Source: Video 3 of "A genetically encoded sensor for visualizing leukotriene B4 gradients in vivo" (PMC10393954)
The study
The authors build GEM-LTB4, a green sensor made from the human LTB4 receptor BLT1 and designed to brighten when it binds LTB4, and test it in cultured cells and in living zebrafish larvae.

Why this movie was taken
It tests the sensor in vivo with LTB4 added from outside. Larvae (3-4 days old, anaesthetised, in isotonic medium, which prevents early leukocyte recruitment and wound closure) express the sensor and the red membrane marker mKate2 in the superficial (suprabasal) epidermis of the tail fin. Spinning disk confocal; pseudo-colour shows the green/red ratio (sensor/mKate2), probably blue low and red high. After a title card, three panels: left, intact fin, GEM-LTB4; middle, amputated fin, GEM-LTB4; right, amputated fin, GEM-LTB4mut, a control with a point mutation (R156A) in the LTB4-binding receptor. 1 µM LTB4 is added after a baseline of about 5 min; "+LTB4" is printed. The clock reaches 44:40, probably min:s; frame interval not stated. Scale bar 100 µm.

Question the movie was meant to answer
Does the sensor ratio change in the fin epidermis after LTB4 is added, and if so where and when, in each of the three conditions?

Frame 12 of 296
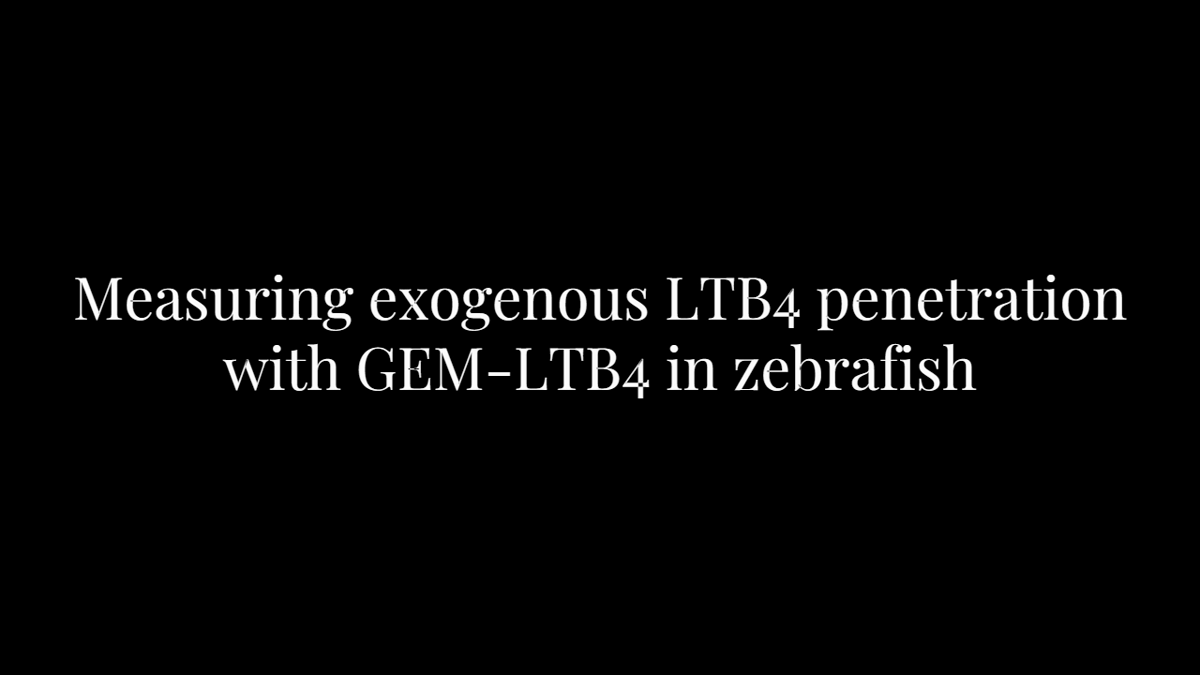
The system is the tail fin epidermis of a zebrafish larva, a thin skin at this age: a superficial sheet sealed by tight junctions over a basal layer, around the fin fold's interior. This barrier separates body fluid from the bath. After injury, leukocytes such as neutrophils make LTB4 from arachidonic acid, and the lipid recruits more leukocytes through the receptor BLT1. Here the superficial cells carry GEM-LTB4, in which BLT1 is the ligand-binding part, so binding should raise green fluorescence relative to mKate2, which corrects for expression and tissue thickness.

The experiment asks whether LTB4 added to the bath reaches the sensor, and by what route. Amputation opens the epithelium, and isotonic medium keeps it open, so LTB4 might enter from the cut edge; in an intact fin it would have to cross the sheet or bind receptors on its outer surface. A ratio front moving inward from the wound would favour the first route, a uniform rise the second. The R156A sensor should stay flat if a rise reflects binding rather than pH, swelling or bleaching.

This frame is only the title card, whose word "penetration" names that question; no tissue is visible, so the baseline state is still unknown.

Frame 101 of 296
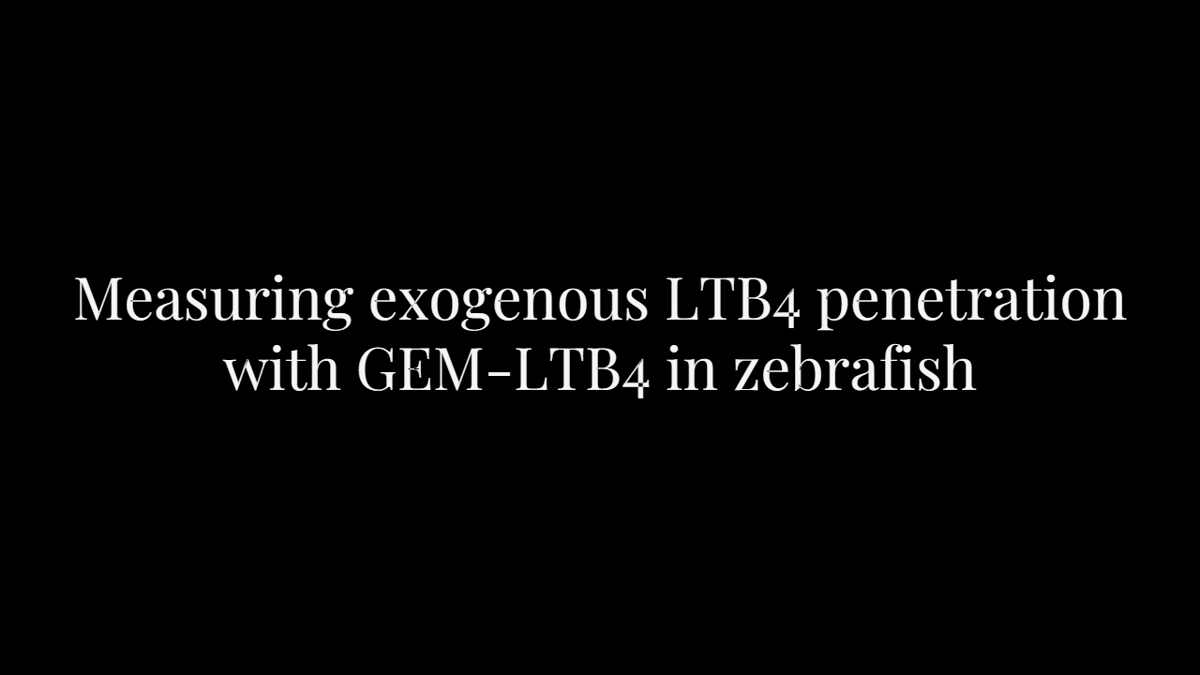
The fin epidermis has not yet come into view: the title card is unchanged through this interval, so the movie still says nothing about the sensor's baseline ratio, the state of the amputated edge, or any response to LTB4. The frames elapsed here are presentation time, not minutes of the experiment, and response timing will have to be read from the printed clock once the three fins appear.

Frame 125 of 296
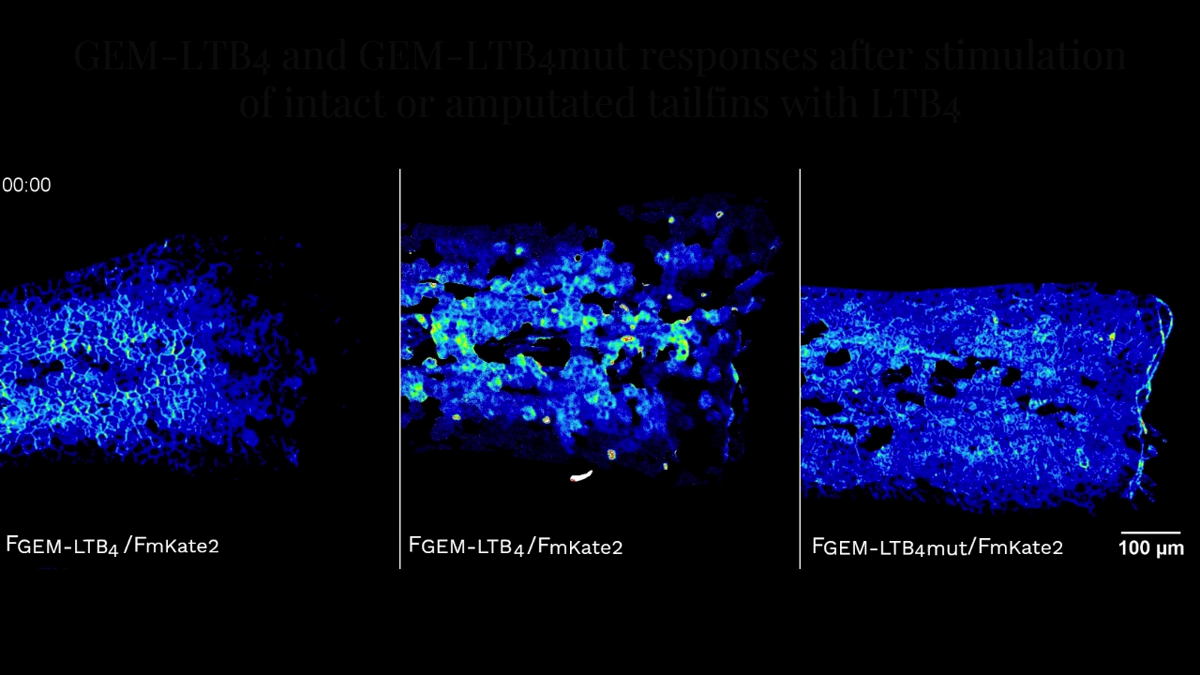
The three fins are at rest at clock 00:00, before any LTB4 is added, so this is the baseline for each. The ratio is low across most of the epidermis but not uniform. In the intact fin it is highest along cell borders, drawing a honeycomb over the central tissue and fading toward the fin margin. Because mkate2 also marks membrane, folded or stacked membrane alone should largely cancel in the ratio; the honeycomb therefore suggests that the receptor-based sensor is relatively enriched over mKate2 at cell-cell borders, although background near the detection limit could exaggerate it. The amputated GEM-LTB4 fin is a patchwork of cells with higher and lower ratios, probably reflecting mosaic expression or differing sensor maturation and trafficking, and many cells beside the cut start lower than those farther in. The empty patches probably lack enough signal to give a ratio.

The mutant fin is mostly low, yet its cut edge carries a thin line of raised ratio. Because R156A should impair LTB4 binding, that line probably reflects folded or damaged tissue or autofluorescence, and a similar rim in the other amputated fin cannot by itself indicate wound-made LTB4. Each fin must therefore be judged against its own starting ratio.

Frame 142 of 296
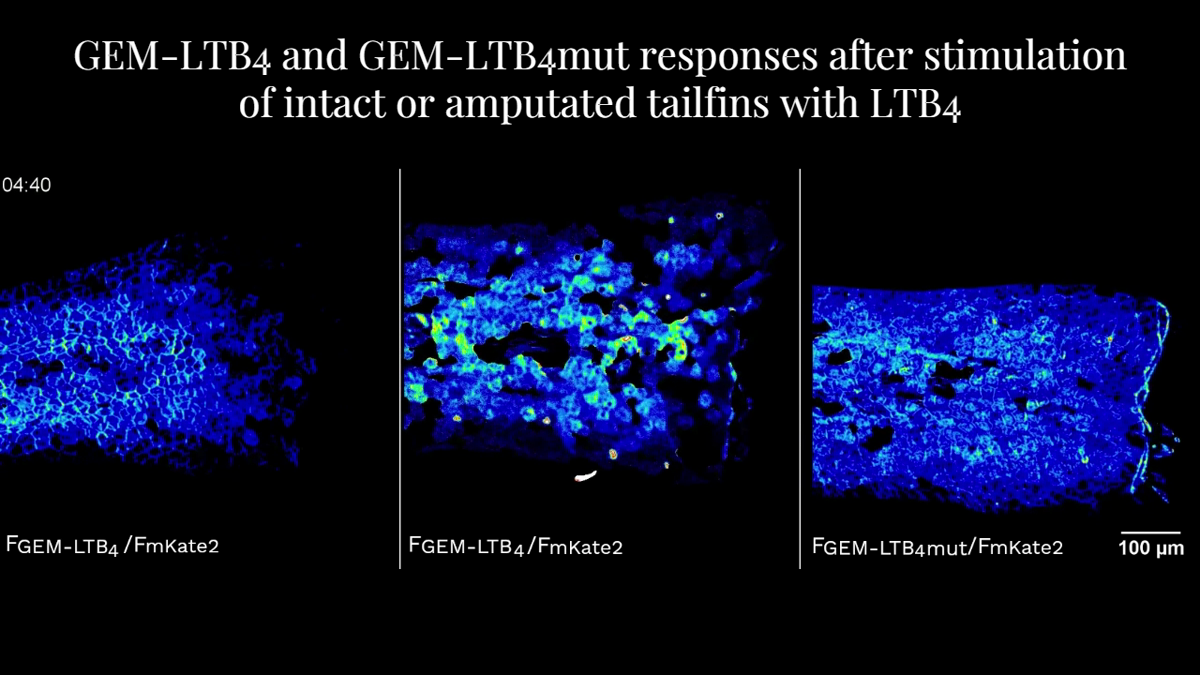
All three fins stay near rest through the pre-stimulus period, from 00:00 to 04:40, but none is perfectly flat. In the amputated GEM-LTB4 fin the ratio creeps up slightly, mainly in patches roughly 80 to 280 µm from the cut, while cells right beside the wound hardly change; no front moves in from the edge. The wounded mutant creeps up by a similar small amount, and the intact fin's honeycomb dims a little. Because the binding-impaired sensor shares the upward creep, it more probably reflects focus or sensor handling than LTB4.

The open wound therefore produces no convincing rise in LTB4 binding over these minutes. That is expected if isotonic medium keeps leukocytes, a main LTB4 source, from gathering, though LTB4 below the sensor's range, or a level already steady at the start, would look the same. Later changes have to exceed this drift to count as a response.

The mutant fin is also shedding tissue: fragments that already sit against its cut edge at 00:00 spread and begin to separate from it, probably loosened damaged cells.

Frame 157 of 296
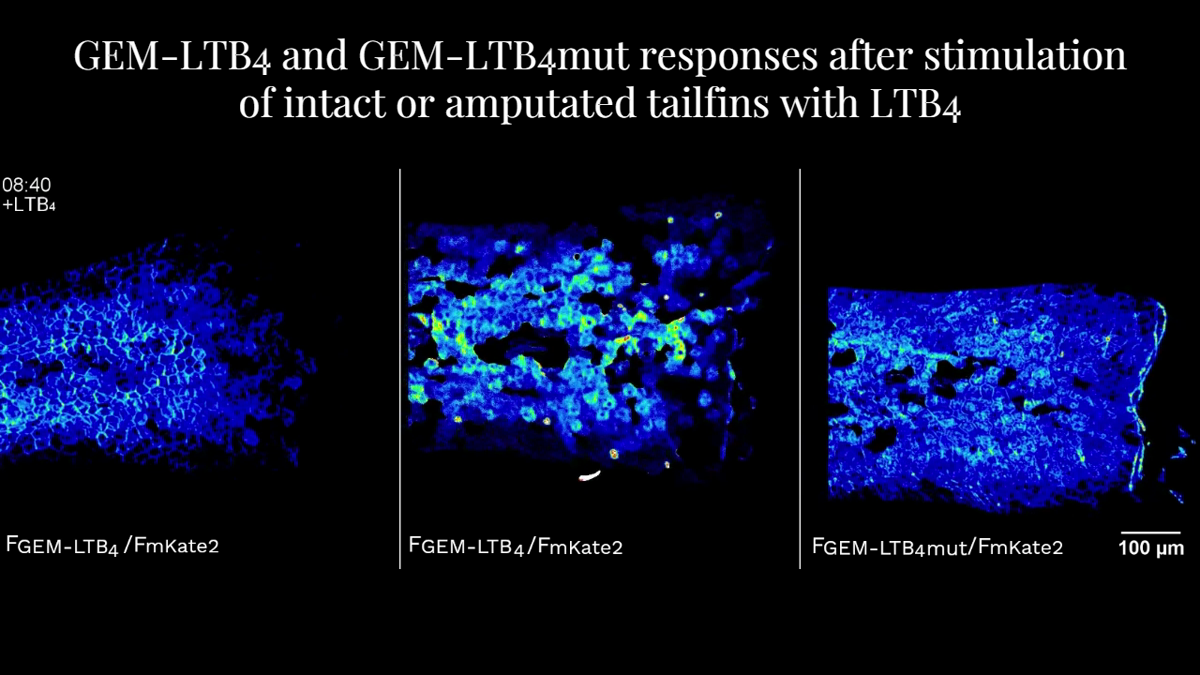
LTB4 is now in the bath (the label is present by 05:20), but the epidermis does not yet show a response that can be called binding. In the amputated GEM-LTB4 fin many central cells are slightly higher at 08:40 than at 04:40, yet this continues the slow creep seen before LTB4 was added, without a step, and the wounded mutant creeps up too. Cells beside the cut, the first that bath LTB4 should reach through the wound, stay at their resting ratio.

This lag probably lies before the sensor: in the paper's companion movie of cultured cells, GEM-LTB4 brightens within about a minute of each effective LTB4 dose. Slow mixing of the added lipid to the wound, or slow passage into the tissue, would explain it.

The intact epidermis keeps its honeycomb and low ratio in the same bath, so about three minutes of LTB4 do not visibly activate its sensor. On its own this says little about the barrier, because the opened fin has not responded either.

The mutant fin shifts slightly, and the fragments shed from its cut edge move farther away.

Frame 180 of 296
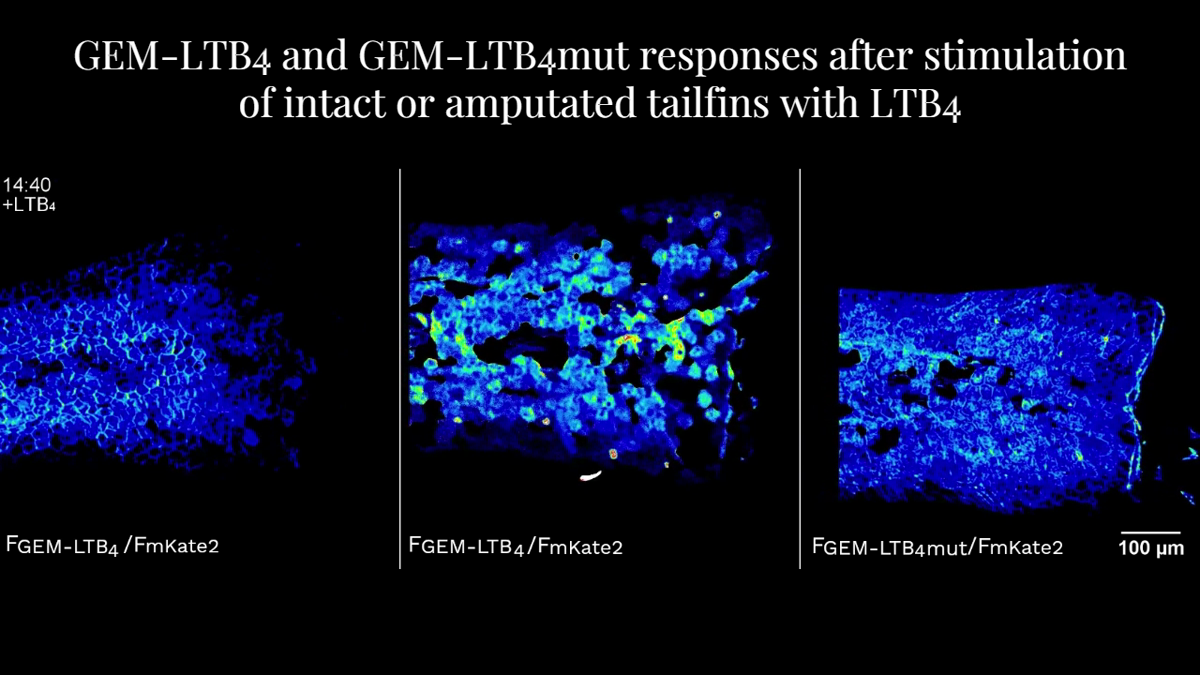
The epidermis beside the wound is now binding LTB4. In the amputated GEM-LTB4 fin, cells within about 100 µm of the cut climb from a low to an intermediate ratio, first faintly at about 11 minutes and clearly from about 12 to 14:40, while tissue farther from the cut stays at its earlier level. This is the first change that exceeds the slow baseline drift.

Its position favours LTB4 entering through the open edge. Free diffusion of a small lipid over tens of micrometres should take seconds, and the sensor in cultured cells responds within about a minute, so the delay of minutes probably reflects slow mixing in the bath, capture by membranes and proteins, or restricted passage beneath the sheet. The elongated strip brightening at the edge could partly be tissue moving into focus.

The intact fin still shows no rise, consistent with a closed barrier. The mutant fin drifts without a matching rise along its wound, which argues against injury or bath addition alone causing the response.

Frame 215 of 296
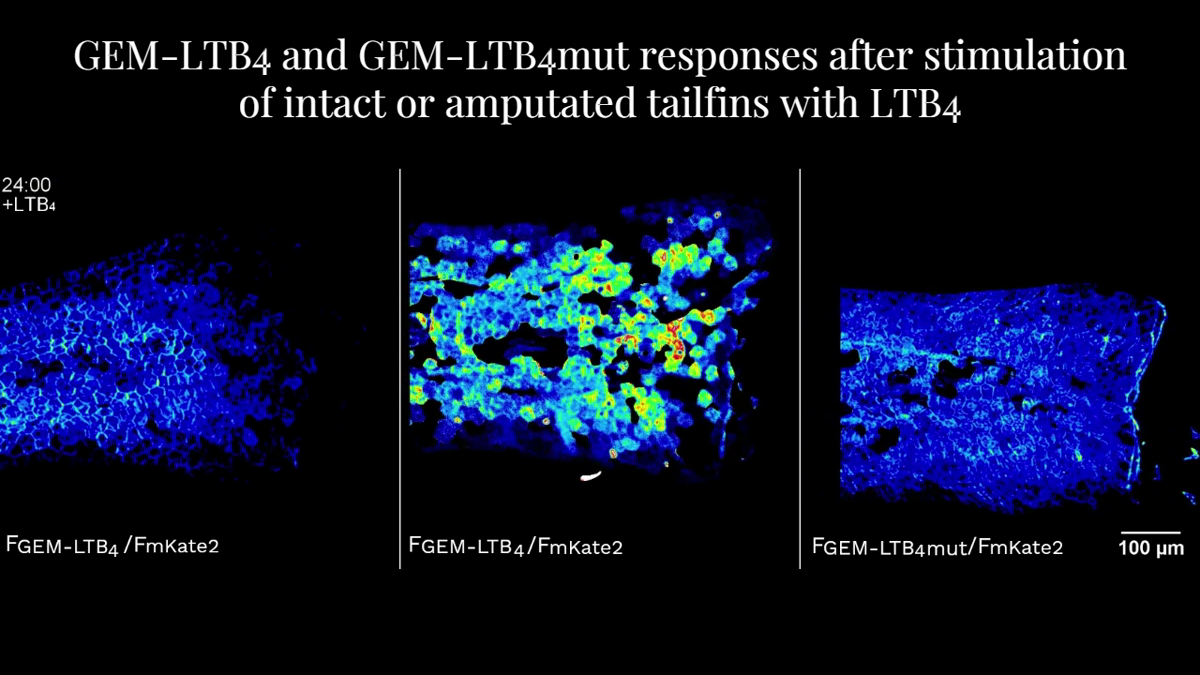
The amputated epidermis is now clearly binding LTB4, and the response sweeps from the wound side toward the body. Cells already raised near the cut climb first, some reaching the top of the scale by about 17:20 to 18:40. Clusters on either side of them follow by about 20:40, and patches roughly 200 µm from the edge rise strongly by 24:00. The half-way point of the rise moves from about 15 minutes at the edge to about 22 minutes at 200 µm, roughly 30 µm per minute. Tissue still farther away begins to gain from about 20 to 22 minutes, modestly so far. The cells right beside the cut have already peaked, at about 19 to 21 minutes, and begin to slip back by 24:00.

This sequence strengthens the case for entry through the open wound. Free diffusion over 200 µm should take about a minute, so the slower spread probably reflects restricted passage beneath the sheet and capture by membranes, proteins or the receptors themselves. The early fall at the edge hints that less LTB4 is arriving there or that the signal is being lost. LTB4 released by the tissue itself cannot be excluded.

The intact fin, bathed in LTB4 for nearly 20 minutes, does not rise, and the binding-impaired mutant, despite its wound, drifts slightly down. The response therefore appears to need both an opened barrier and a functional binding site.

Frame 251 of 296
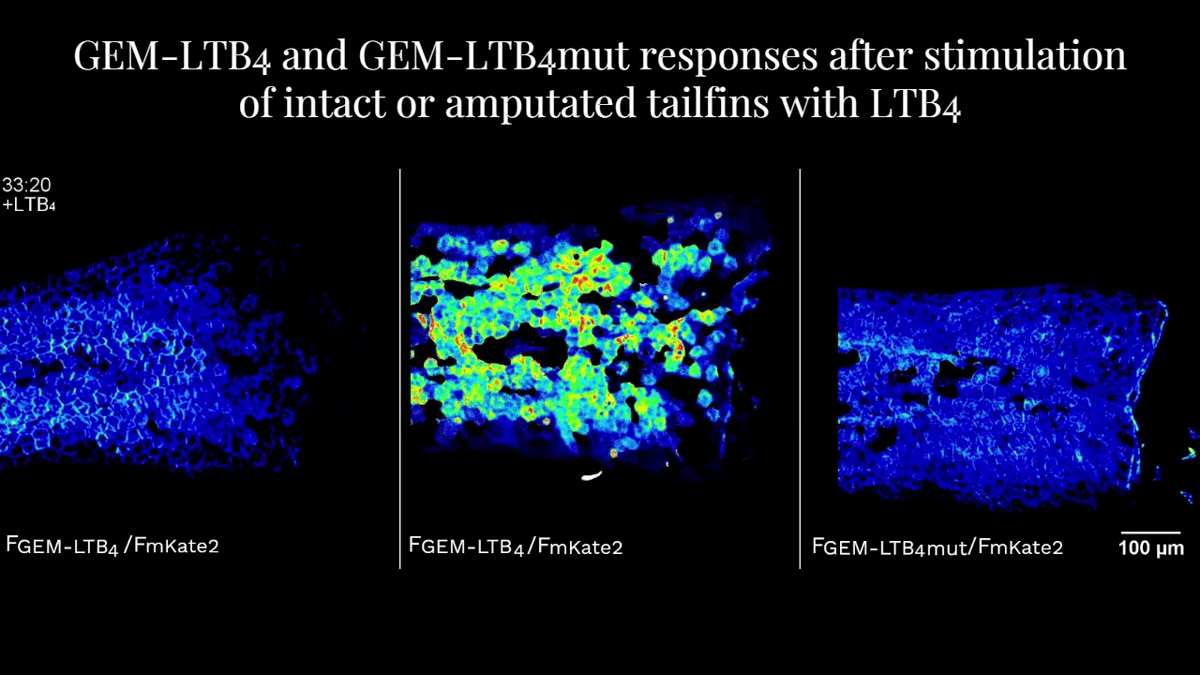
The amputated epidermis now binds LTB4 far from its wound, and the response shifts toward the body. Tissue around the central gap, roughly 350 µm from the cut, climbs steadily from 24:00 to 33:20, and some cells 450-500 µm away reach high ratios by about 30:00 to 33:20. Over the same minutes, cells within about 80 µm of the cut lose roughly half of their gain, so rise and fall are under way together in one sheet.

The spread no longer looks like a front slowed by diffusion. Tissue from about 250 to 500 µm reaches its half-way point almost together, at about 24 to 27 minutes, faster than the first 200 µm was crossed. Beyond about 380 µm, cells toward the two fin margins rise about four minutes before those on the midline. LTB4 may therefore be carried by fluid moving through the thin fin folds and reach the thicker midline late, or may also enter elsewhere than the cut; distant cells with more responsive sensor could contribute.

The decline near the cut could mean LTB4 is being broken down or its entry is falling, or that sensor is internalised or bleached. The mutant's ratio drifts down a little, so a general change in fluorescence cannot explain the spread, though a small downward drift may add to the decline. The intact fin's cell borders look at most slightly brighter.

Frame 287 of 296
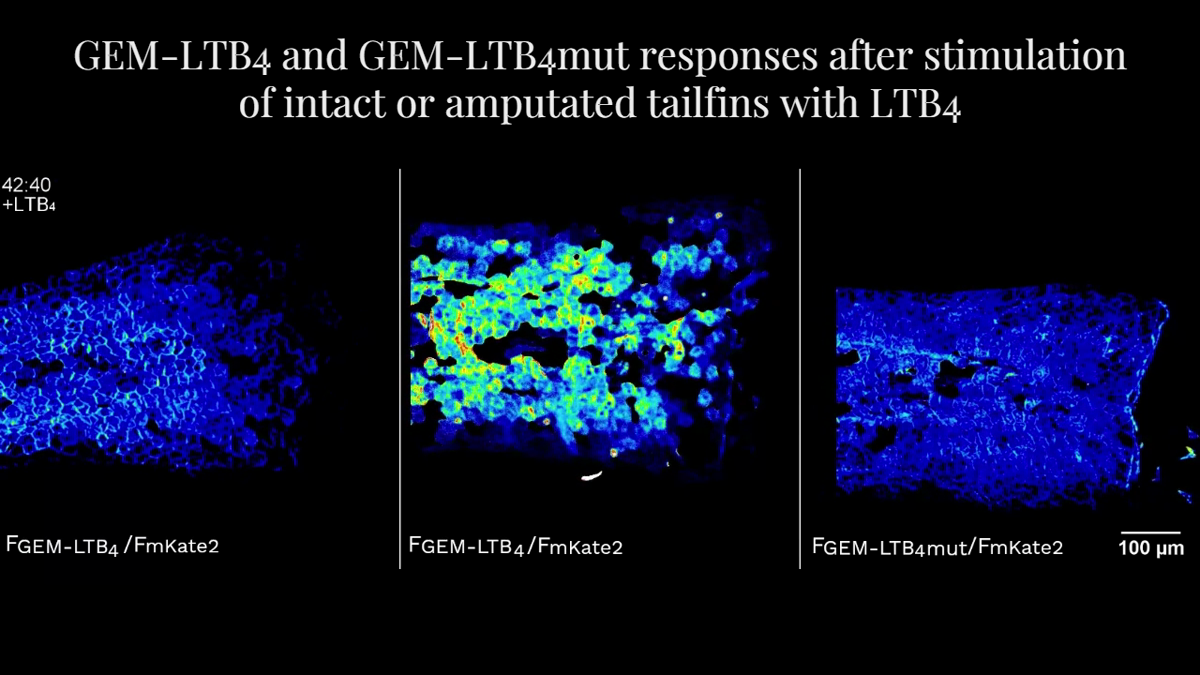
The amputated epidermis is past its peak, and its sensor signal is falling in roughly the order in which it rose. By 42:40 cells within about 80 µm of the cut keep only about a fifth of their gain, and the clusters 80 to 230 µm away about a third, having lost most of their highest ratios. Cells on the body side of the central gap responded last, reach their highest ratio only at about 36 to 37 minutes, and by 42:40 have given back only about a fifth of their gain.

This looks like a pulse passing inward, with less LTB4 entering or the tissue breaking it down, probably by oxidation. In other systems LTB4 is inactivated enzymatically (LTB4 12-hydroxydehydrogenase, PMC4523677), but this movie does not show that. Bleaching or another general drift does operate: the mutant's ratio keeps sinking through this interval, as its fluorescence does in cultured cells. It cannot be the main cause, however, because cells near the cut lose most of their gain while cells on the body side of the same field stay high. Sensor that is internalised and quenched after binding would also fade in order of exposure, so it remains possible.

The intact fin's borders show no clear further rise; only its faint margin cells gain very slightly, which could be focus or a trace of leakage. The mutant shows brief specks at its gaps.

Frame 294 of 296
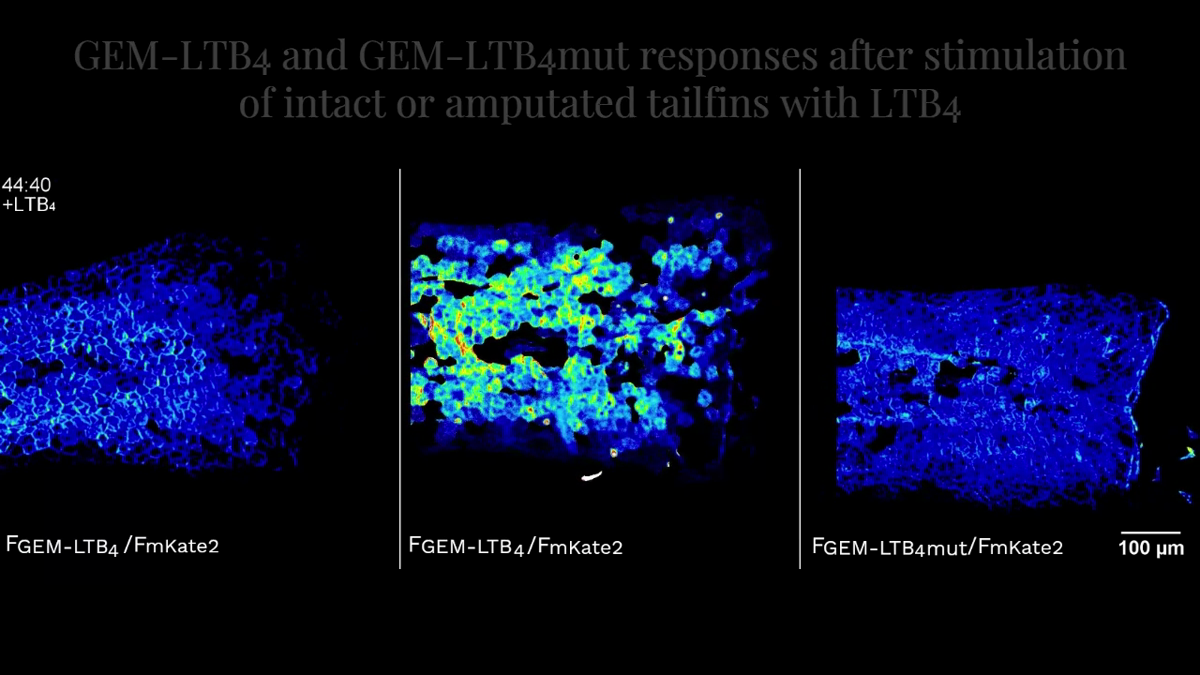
The amputated epidermis goes on losing LTB4 signal at about the same slow pace over these last two minutes. From 42:40 to 44:40 its ratio eases down slightly; cells beside the cut are now close to their resting level, tissue midway keeps a small part of its gain, and cells on the body side of the central gap stay well raised. Binding is therefore fading gradually, earliest at the wound, rather than switching off. Since LTB4 was not visibly washed out, slow resealing of the wound, local breakdown or sensor internalisation could each contribute.

The intact fin ends close to its baseline about 40 minutes after LTB4 addition, and the wounded mutant fin ends below its own, without ever showing a wound-side wave. Together the three fins suggest that the closed superficial sheet largely keeps LTB4 from the sensor, that an open wound lets it in and inward over hundreds of micrometres, and that the rise requires ligand binding. The mutant cannot show where the LTB4 came from. The paper's companion movie of a wounded fin without added LTB4 helps: its caption places the rise at 1:20 on a clock started about 20 minutes after wounding, in the basal layer and in only 3 of 10 larvae, far later than here. A superficial-layer fin treated the same way without LTB4 would be the closer test.

